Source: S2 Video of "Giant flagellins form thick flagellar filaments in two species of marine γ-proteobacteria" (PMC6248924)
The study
The authors use sequence analysis, light and electron microscopy and protein identification to study bacteria whose genomes predict unusually long flagellins, the proteins that build the flagellar filament. Two marine, hydrocarbon-degrading γ-proteobacteria were chosen, Bermanella marisrubri Red65 and Oleibacter marinus 2O1.

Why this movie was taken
It is the motility screen for O. marinus 2O1 (a companion movie shows B. marisrubri). Live, unlabelled cells were grown for 24 h in Marine Broth 2216 with 1% Tween 80 at 28°C with shaking at 200 rpm. A 5 µL drop of culture was placed on a slide and viewed by differential interference contrast through a 100× oil-immersion objective. Single greyscale panel, no fluorescent marker, no mutant or drug treatment. Playback speed is unaltered (real time); the frame interval is not stated and no clock or scale bar is visible in the frames supplied. About half of the file's 895 frames are distinct, so many are repeats. The paper does not identify the larger clumps or the round ringed objects.

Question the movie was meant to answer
Do the cells in this culture swim, and if so, how many and in what manner?

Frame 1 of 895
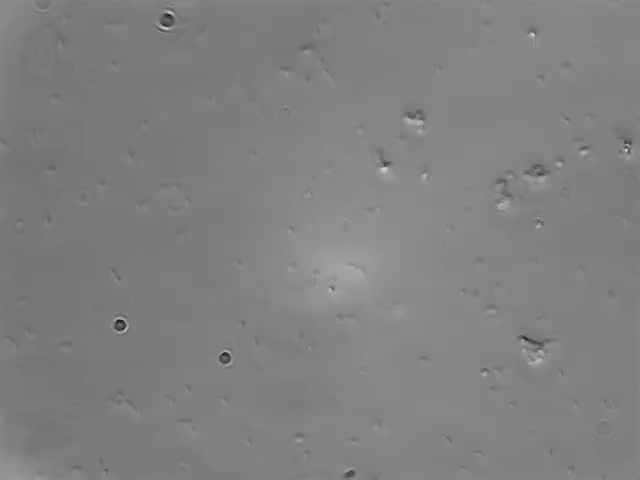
These are live *Oleibacter marinus* cells, a marine bacterium that feeds on hydrocarbons, taken from a 24 h culture given Tween 80, an oleate ester that probably serves as a carbon source. In flagellated bacteria generally, a rotary motor in the envelope, driven by protons or sodium ions flowing inward, turns a helical filament built from thousands of flagellin subunits. The subunits are exported through the hollow filament and assemble at its tip (PMC10866024). Here the genome predicts unusually long flagellins, so the movie asks whether cells in this culture swim. The filament, only tens of nanometres thick, cannot be resolved by DIC, so its work must be inferred from how cell bodies move.

Most cells are dispersed singly through the drop, appearing as small dots and short rods whose refractive index gives them shaded relief; the fainter ones probably lie at other depths. Larger irregular clumps may be aggregated cells, perhaps with residual substrate. The round ringed bodies are not part of the culture: identical rings sit at the same places in the companion movie of *B. marisrubri*, so they are almost certainly dirt in the optics.

One frame cannot show who is swimming. A motile cell should make sustained, directed runs independent of its neighbours, whereas Brownian motion only jiggles cells and flow carries neighbours along together.

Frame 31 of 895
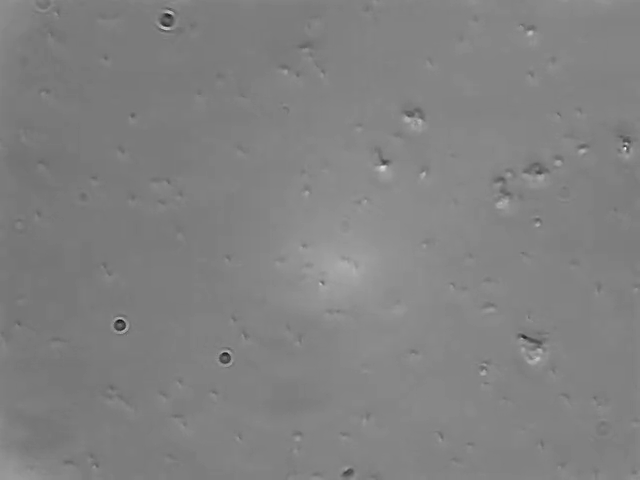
Most *O. marinus* cells are being carried rather than swimming. Across the field, single cells shift by a little under one body length relative to the clumps, in nearly the same direction and keeping their spacing, as liquid flow under the coverslip would produce. The clumps and a second set of single cells creep together by only a small fraction of a body length, so they are probably stuck to a slide that is itself edging along, too slowly to explain the shared drift.

At least two cells break from it. One near the centre advances steadily, slanting upstream through about two body lengths, and another, between the centre and the large clumps, crosses the current obliquely at two to three times its neighbours' pace. Both hold their course throughout, whereas Brownian jiggling would keep changing direction. Flagellar swimming is the likeliest cause, although a different flow at another depth could mimic it.

So a small minority may be motile. The rest may lack a filament, have idle motors at this culture age, or simply be resting; the movie cannot tell these apart.

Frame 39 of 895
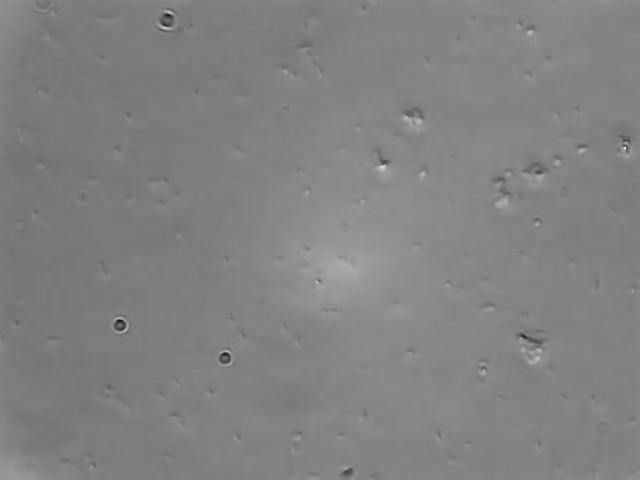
Most *O. marinus* cells are still riding the liquid rather than propelling themselves. Across much of the field, free rods shift by a fraction of a body length in one shared direction while keeping their spacing, and I see no new swimmer among them. A few single cells, including one just above the centre, stay in place with the clumps, so they are probably attached to the glass, or sit in nearly still liquid beside it.

The same two exceptions persist, which strengthens the case for swimming. The cell near the centre gains ground against the current, while the one between the centre and the clumps keeps crossing it, covering several times its neighbours' distance. Once the local drift is subtracted, the two move through the liquid at broadly similar speeds, in nearly opposite horizontal directions. That is what flagellar thrust would give cells pointing different ways, probably from rotating filaments too thin to see here. Flow at another depth is now a weaker explanation, because it would have to run two ways.

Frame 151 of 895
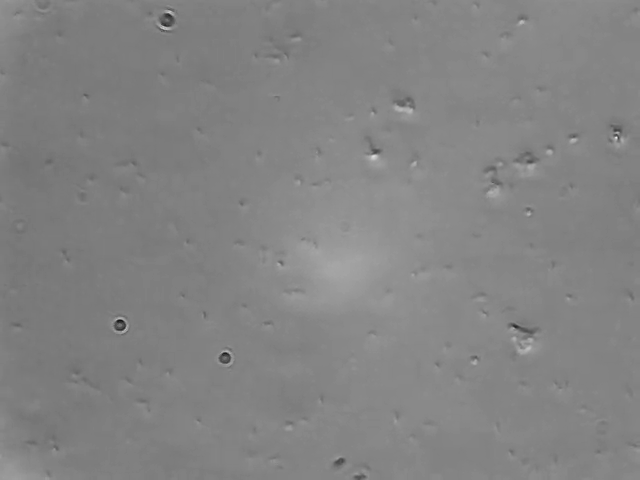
At least three *O. marinus* cells are now clearly swimming while the current carries nearly all the others. Free rods all over the field drift between two and three body lengths in one direction, and small groups keep their arrangement, which independent swimmers would soon lose. A second set of single cells moves only with the clumps, so these cells are probably attached to the same glass.

The counter-current cell near the centre turns back almost on its own track within about ten frames, runs roughly four body lengths through the liquid, then slows until it moves hardly faster than its neighbours. In other marine bacteria with a single flagellum, reversing the motor gives such run-reverse tracks (PMC12173485); that is a plausible cause here, but the motor is not seen.

The oblique crosser swings through a wide arc and covers about ten body lengths relative to the liquid, skirting cells just above the centre and emerging beyond them. From about halfway, a third small cell runs in from the field's edge and passes among the uppermost cells toward the elongated clumps, about nine body lengths almost straight across the current. It heads the opposite way to the second cell, at the same time and among passive drifters. Flow at other depths can hardly explain a curve, a turn-back and two opposed headings, so flagellar thrust is very probable.

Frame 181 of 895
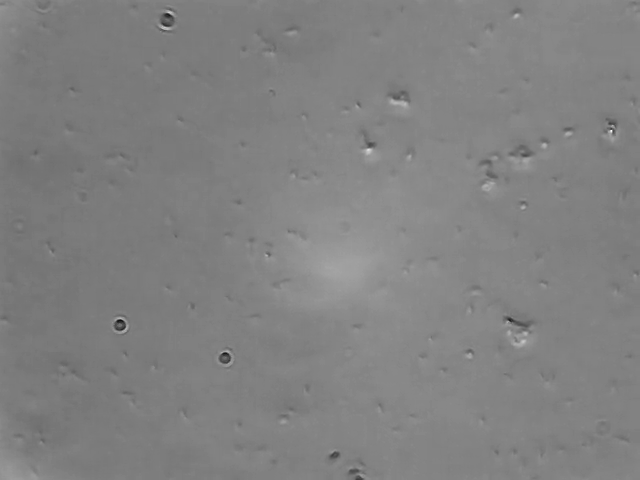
Two *O. marinus* cells swim across the current in opposite directions while most are carried passively. The clumps and several single cells creep together, so these cells are probably attached to the glass. Once that creep is subtracted, the free rods share a steady residual drift of about half a body length. Against that, the swimmer above the centre covers about three body lengths one way, and the one approaching the elongated clumps about four the other way, each holding its course. No single stream could carry both, so flagellar thrust is the best explanation. The cell that had turned back earlier now only drifts, so its motor is probably idle or its filament is giving little thrust.

One small rod above the large lower clump advances steadily at two to three times the rate of nearby free cells. Because it heads largely the same way as they do, it could be swimming downstream or riding a faster layer, so it is weaker evidence.

A second rod, beside that clump, swings nearly upright yet translates no farther than the drifters. Rotational Brownian motion or shear could turn a short rod this way without a working motor.

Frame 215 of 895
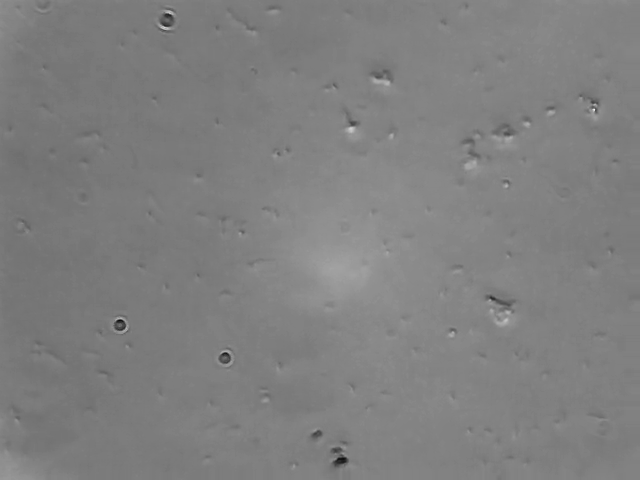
Two *O. marinus* cells keep swimming, still in opposed directions, while the rest show no propulsion of their own. The slide's creep grows and quickens toward the end, but relative to the glass-bound clumps, free rods all over the field share a slow drift of somewhat under one body length. One swimmer runs about five body lengths along the flank of the elongated clumps without slowing or sticking. The other, beyond the centre, covers about two and a half the opposite way, and its path bends until it is also gaining ground upstream. A drifting cell cannot do that, so steered or deflected flagellar swimming is likely.

Just above the centre, two neighbouring cells close much of the gap between them without either appearing to swim: one moves only with the glass, so it is probably stuck, and the current brings the other toward it.

The small rod above the large lower clump keeps going. Measured against the glass, it travels at more than twice its free neighbours' speed, with little sign of pausing, and its path now slants across theirs. A faster layer of liquid alone explains that slant less well, so thrust becomes more plausible for this cell too.

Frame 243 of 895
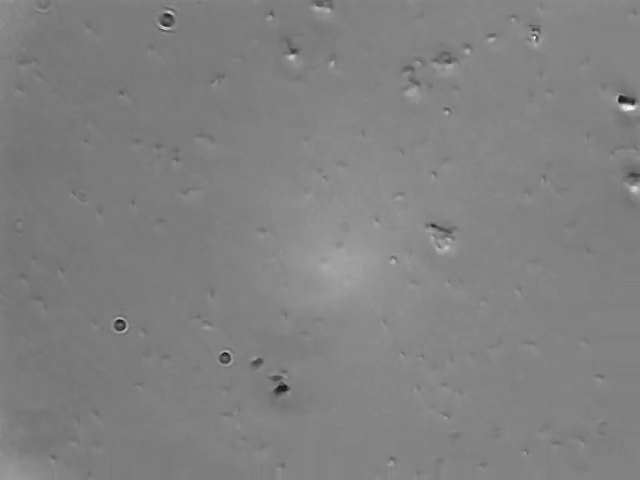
Several *O. marinus* cells swim in different directions although the whole slide now travels much faster, bringing new dark bodies into view, so that most apparent motion is stage movement. Measured against the glass-bound clumps, free rods across the field share a drift of well under a body length and keep their arrangement. Several single cells move exactly with the clumps, consistent with attachment.

The fast swimmer leaves the elongated clumps behind and covers about four body lengths almost straight across the current, toward the triangular clump. The one that had bent upstream gains another body length or so against the flow before the slide carries it toward the field's edge. The small rod above the triangular clump still outpaces its neighbours about twofold, slanting across their drift the other way.

Far across the field, the cell that had turned back and then drifted starts to run again, in nearly the same direction as the slanting rod. Their shared heading would fit a faster layer, but this cell has already reversed and paused, so it is more likely restarting its flagellar motor. Motility here is therefore well supported, though only in a handful of cells.

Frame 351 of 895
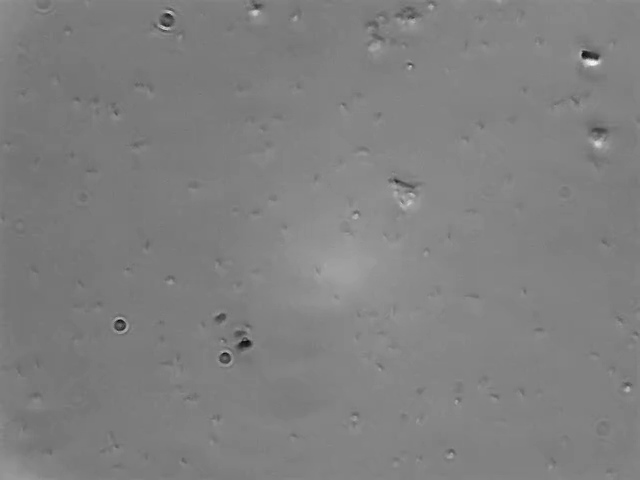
One *O. marinus* cell swims through about twelve body lengths while the slide's travel slows almost to a stop, which gives a clean test. It crosses the current steadily, slips along the flank of the triangular clump and emerges beyond it without being held. Over the same time the close pair of rods beyond that clump drifts only about two body lengths, at an almost constant rate and with its spacing unchanged, and a trio on the far side of the field does much the same. The drift does not depend on the slide's motion, so it is liquid flow, probably from evaporation or settling under the coverslip.

The slanting rod passes other cells above the clump and keeps its line, covering nearly six body lengths, more than twice its neighbours' distance. So long and straight a path makes slow swimming likely. On the far side of the field, the cell that had restarted first keeps its place against the glass, then runs about two body lengths at a slant. It may be briefly tethered, or holding against the stream.

Other single cells, including the small round-looking one beside the triangular clump, move exactly with the glass, so they are probably attached, though the movie cannot say whether flagella hold them there.

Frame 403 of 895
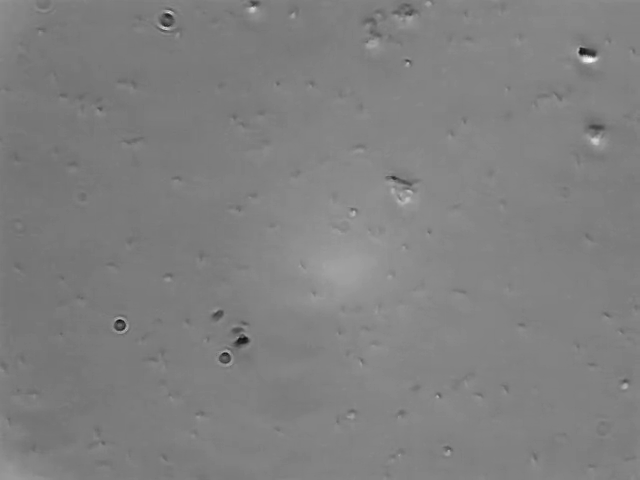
One small *O. marinus* cell swims away from the triangular clump while almost all free cells are still carried by the current. It emerges beside the clump early in the interval, passes a faint pair below it, and travels about six body lengths nearly at right angles to the shared drift, some five times farther than its neighbours. A faster layer running the same way could not do this, nor should Brownian jiggling give so large and straight a displacement. It continues the course of the swimmer that had just passed along that clump, so it is almost certainly the same cell under sustained flagellar thrust.

The slanting rod, now well beyond the clump, covers about three body lengths, again well ahead of nearby drifters.

Two neighbouring rods nearby drift steadily, as do the far-side trio and the pair beyond the clump. Measured against the glass-bound cells, free rods travel roughly one body length, and the modest differences between them fit flow that varies with depth. So swimmers remain a small minority.

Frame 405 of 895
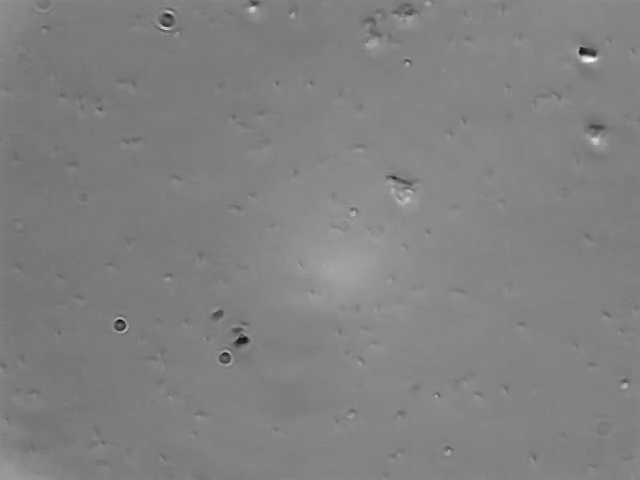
Most free *O. marinus* cells still ride the current. In this very short interval they shift by a small fraction of a body length in the same direction as before, while the clumps and several surface-associated cells stay put, so the drift belongs to the liquid and not the slide.

Two cells break from it. The small cell below the triangular clump, probably the one flagged in the last note, moves a little under half a body length almost at right angles to its neighbours' drift, in a step several times longer than theirs. This continued heading strengthens the case for flagellar thrust. A second small cell, in the far upper corner on the other side of the field, moves a similar distance against the current.

Each displacement is essentially one step, so neither shows a sustained run within this interval, and Brownian motion or a local eddy remains possible for the second. Still, two headings that differ from each other and from the flow favour independent swimming by a few cells.

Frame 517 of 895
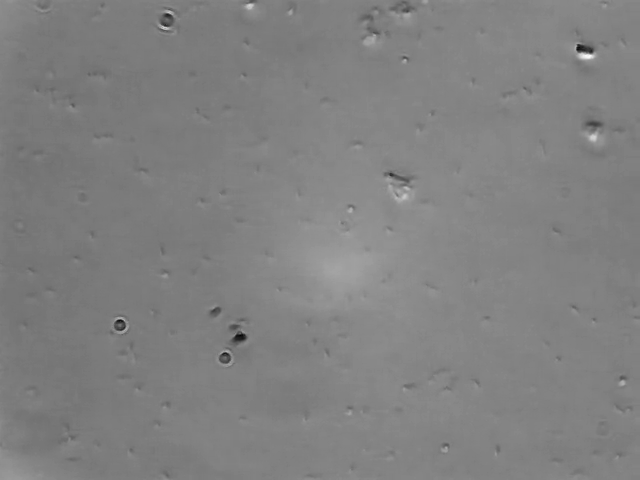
One *O. marinus* cell keeps swimming for the whole of this longer interval, although advection still dominates the culture. The small cell below the triangular clump travels about eleven body lengths, across the current and partly upstream, threading between rods that drift. Its heading wavers but never reverses, and its speed through the liquid is four to five times the drift, so flagellar thrust is very probable.

The second cell flagged last time, in the far upper corner, runs about two and a half body lengths against the current within the first twenty frames. It then stops short, holds roughly still, and later moves off across the flow to the field's edge. Stops between runs fit a motor that works intermittently, or brief contact with the glass.

Measured against the glass-bound clumps, other free rods travel two to three body lengths in one direction at a nearly steady rate. The pair beyond the triangular clump and the far-side trio keep their spacing. Two rods just below that clump move perhaps a fifth farther, as a slightly faster layer would carry them. Several single cells move only with the clumps, and free cells glide past them, so attachment probably holds these cells against the current.

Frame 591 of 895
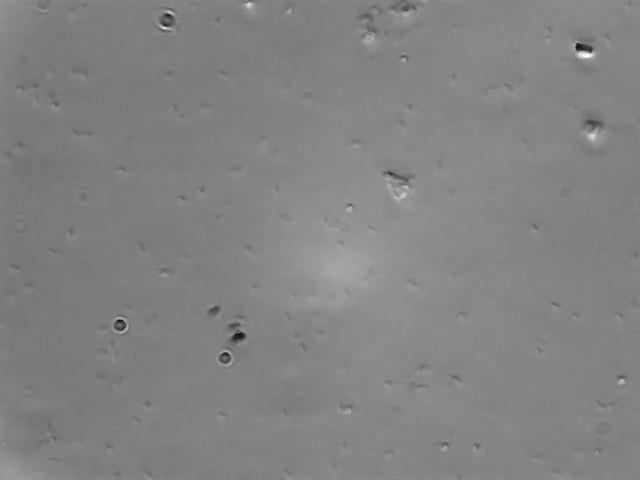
Three *O. marinus* cells swim independently while the rest remain passengers. The swimmer from below the triangular clump runs another five to six body lengths across the current, then meets a glass-bound cell near the bottom of the field until their images overlap. It arrives from across the stream, not along it, so thrust, and not drift, brings the two together, though it may only be passing at another depth.

A new small cell enters at the field's edge beside the uppermost dark bodies and bends from a downstream course to one nearly across the flow, covering six body lengths or more. On the far side, the slanting rod keeps its line toward the same edge at about twice its neighbours' pace.

Free rods elsewhere travel just under two body lengths relative to the clumps, all in one direction at a steady rate, and the pair beyond the triangular clump keeps its spacing. The slide itself barely moves, so this is liquid flow. Small differences in distance, roughly a fifth either way, are no more than depth could give. The movie does not show whether the passive cells lack filaments or have idle motors.

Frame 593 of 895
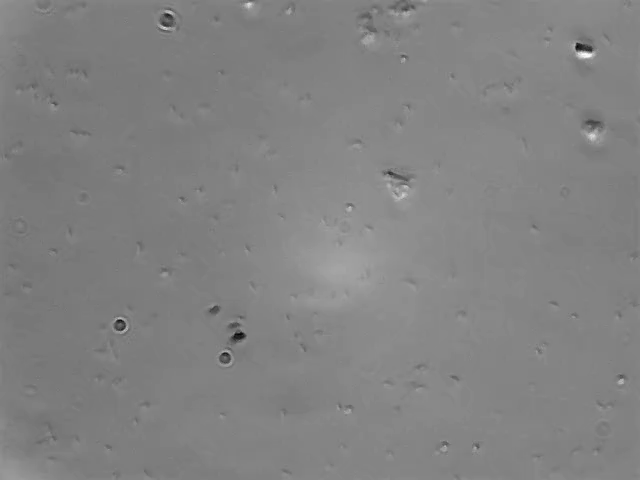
The free *O. marinus* cells keep riding the same current in this very brief interval. Single rods on both sides of the field shift by a fraction of a body length in the established direction. The clumps stay still, as do several single cells, including two close to drifting rods on the side of the field away from the triangular clump, which fits cells held to the glass while liquid passes.

Near the bottom of the field, a small faint cell now stands a little clear of the glass-bound cell whose image it had overlapped, on the side opposite to that from which the swimmer approached and slightly downstream. This is probably that swimmer, having gone past without sticking. Its faintness suggests that it lies at another depth, so the two cells may never have touched.

Some faint rods change tilt or sharpness, but no more than rotational jiggling, depth or compression could give. So short a sample cannot add a sustained run, but it does not weaken those already seen.

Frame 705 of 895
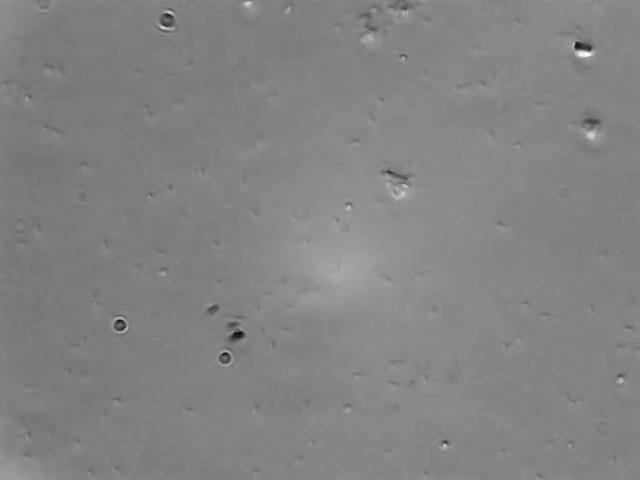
One *O. marinus* cell swims about eleven body lengths across the current while nearly all the others are carried by it. This small cell, which came in at the field's edge, passes between the loose chain of cells and the dark bodies beyond the triangular clump, holding an almost straight course. Its speed through the liquid is about four times the drift, so flagellar thrust is very probable. The slanting rod on the far side leaves the field early in the interval, still on its line.

Measured against the clumps, which barely shift, other free rods travel roughly two and a half body lengths in the established direction at a steady rate. The loose chain drifts as a unit, so its members may be joined, and none breaks away. Rods differ in distance by up to about a quarter either way, as flow slowed close to the glass would produce.

Near the bottom of the field, a drifting cell closes steadily on a glass-bound one until the two can no longer be told apart. This could be contact or passage at another depth; later separation would favour passage. Another drifter slips past the bound cell beside the triangular clump without being held. Filaments could still be present but idle in the passive cells.

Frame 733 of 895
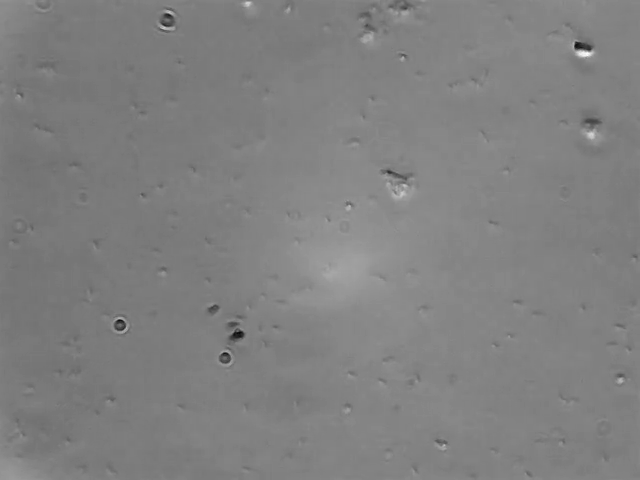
The small *O. marinus* swimmer beyond the triangular clump, on the side toward the field's edge, keeps its course. It moves steadily at a steep angle to the current, covering about four times its neighbours' distance. It also shares their sideways drift, as a cell swimming within the moving liquid would. It holds its heading throughout, whereas Brownian jiggling should keep changing direction. A nearby rod and cells farther along move only with the current, so a local cross-flow is unlikely. Flagellar thrust is the probable cause, now sustained through several intervals.

Elsewhere, free rods drift a little under one body length and the clumps stay still. Near the bottom, the merged pair now extends downstream of the bound cell's position, favouring passage, but no clean gap has opened.

Active swimming is thus firmly indicated but remains confined to a very few of the cells in view.

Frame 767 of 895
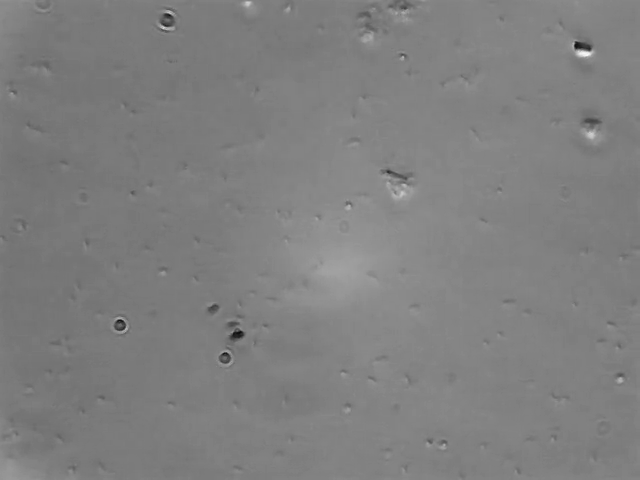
The *O. marinus* swimmer beyond the triangular clump keeps its course but more slowly. It travels a little over two body lengths nearly at right angles to the current while sharing most of its neighbours' sideways drift. Rods on either side of its path move only with the stream, and Brownian jiggling should have turned so small a cell by now. Flagellar thrust is therefore the likeliest cause. It now covers almost three times its neighbours' distance, down from four, and its speed through the liquid has fallen by about a third, so its motor may be slowing, or the cell may be tilting out of the focal plane.

Other free rods drift somewhat under one body length without independent turns. Near the bottom of the field, the merged pair opens a clear gap: the bound cell stays put and the drifter continues downstream, confirming passage without lasting attachment. Most cells still show no propulsion, so swimming remains rare.

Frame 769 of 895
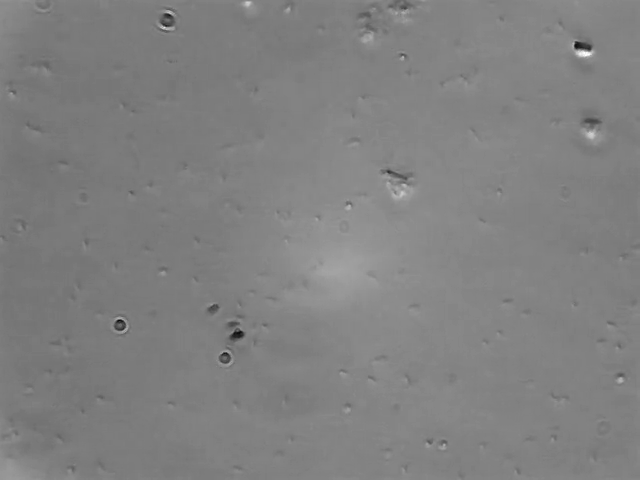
The free *O. marinus* cells go on riding the current, and this very brief interval shows no new swimming. Single rods on both sides of the field shift by only a small fraction of a body length in the established direction. The clumps and several single cells, including the one beside the triangular clump, stay put, as cells held to the glass should while liquid passes.

Beyond the triangular clump, one small cell looks slightly more elongated but gains no clear distance. It may have tilted, by rotational jiggling or while swimming, though so slight a change could also come from focus or compression. I cannot tell whether the probable swimmer of the last two notes is still under thrust, because any step here is too small to separate from jiggling. The case for swimming therefore still rests on its earlier sustained run, and swimmers remain rare.

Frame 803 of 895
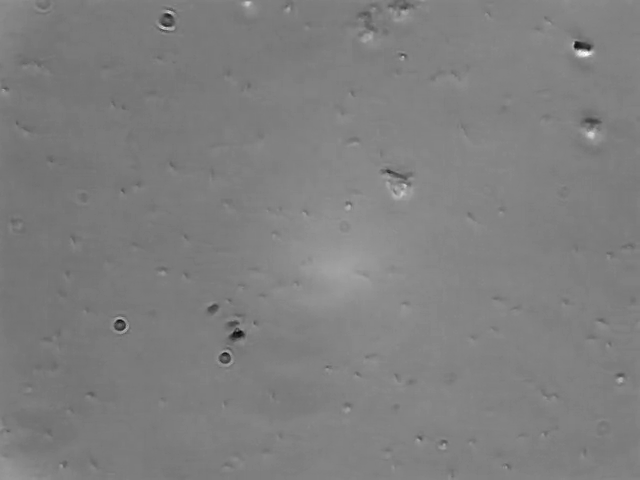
The small *O. marinus* swimmer beyond the triangular clump is still outrunning the current. It travels roughly twice its neighbours' distance, nearly at right angles to their drift. It no longer shares their sideways displacement, so relative to the liquid it must be pushing slightly upstream, at about two and a half times the drift speed. The rod on the clump side of its path moves only with the stream, which argues against a local eddy. The cell stays in view throughout, so continuing flagellar thrust is likely, though weaker than when it first crossed the field.

The other free rods I can follow move about one body length or a little less in the shared direction. Glass-bound cells and clumps stay fixed, and the drifter near the bottom of the field keeps pulling away from the bound cell it passed. Active swimming still looks confined to very few cells.

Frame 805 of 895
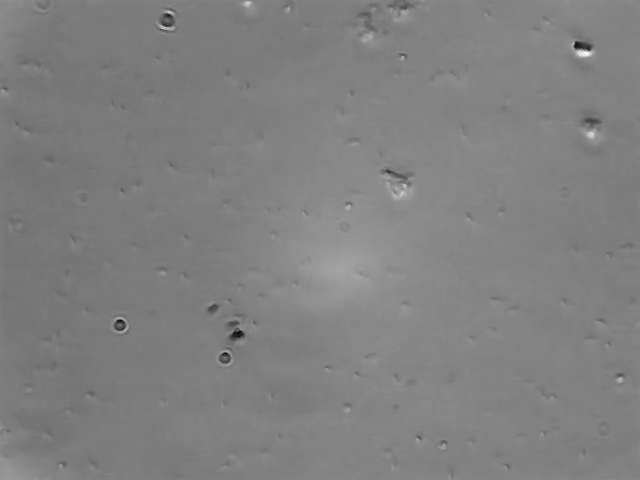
The free *O. marinus* cells are still carried by the current, and this very brief interval adds no evidence of swimming. Beyond the triangular clump, single rods shift by only a fraction of a body length in the established direction. The clumps stay fixed, so this is liquid drift and not slide movement. A few single cells in the same area keep their places beside drifting rods, probably because they are held to the glass.

The small cell that is probably the suspected swimmer makes no clear advance, while the rod on its clump side drifts past. Its lack of downstream movement could mean it is pushing against the flow, has touched the glass or sits in slower liquid beside it. One short step, comparable to jiggling, cannot separate these. The case for thrust therefore rests on the longer runs already described.

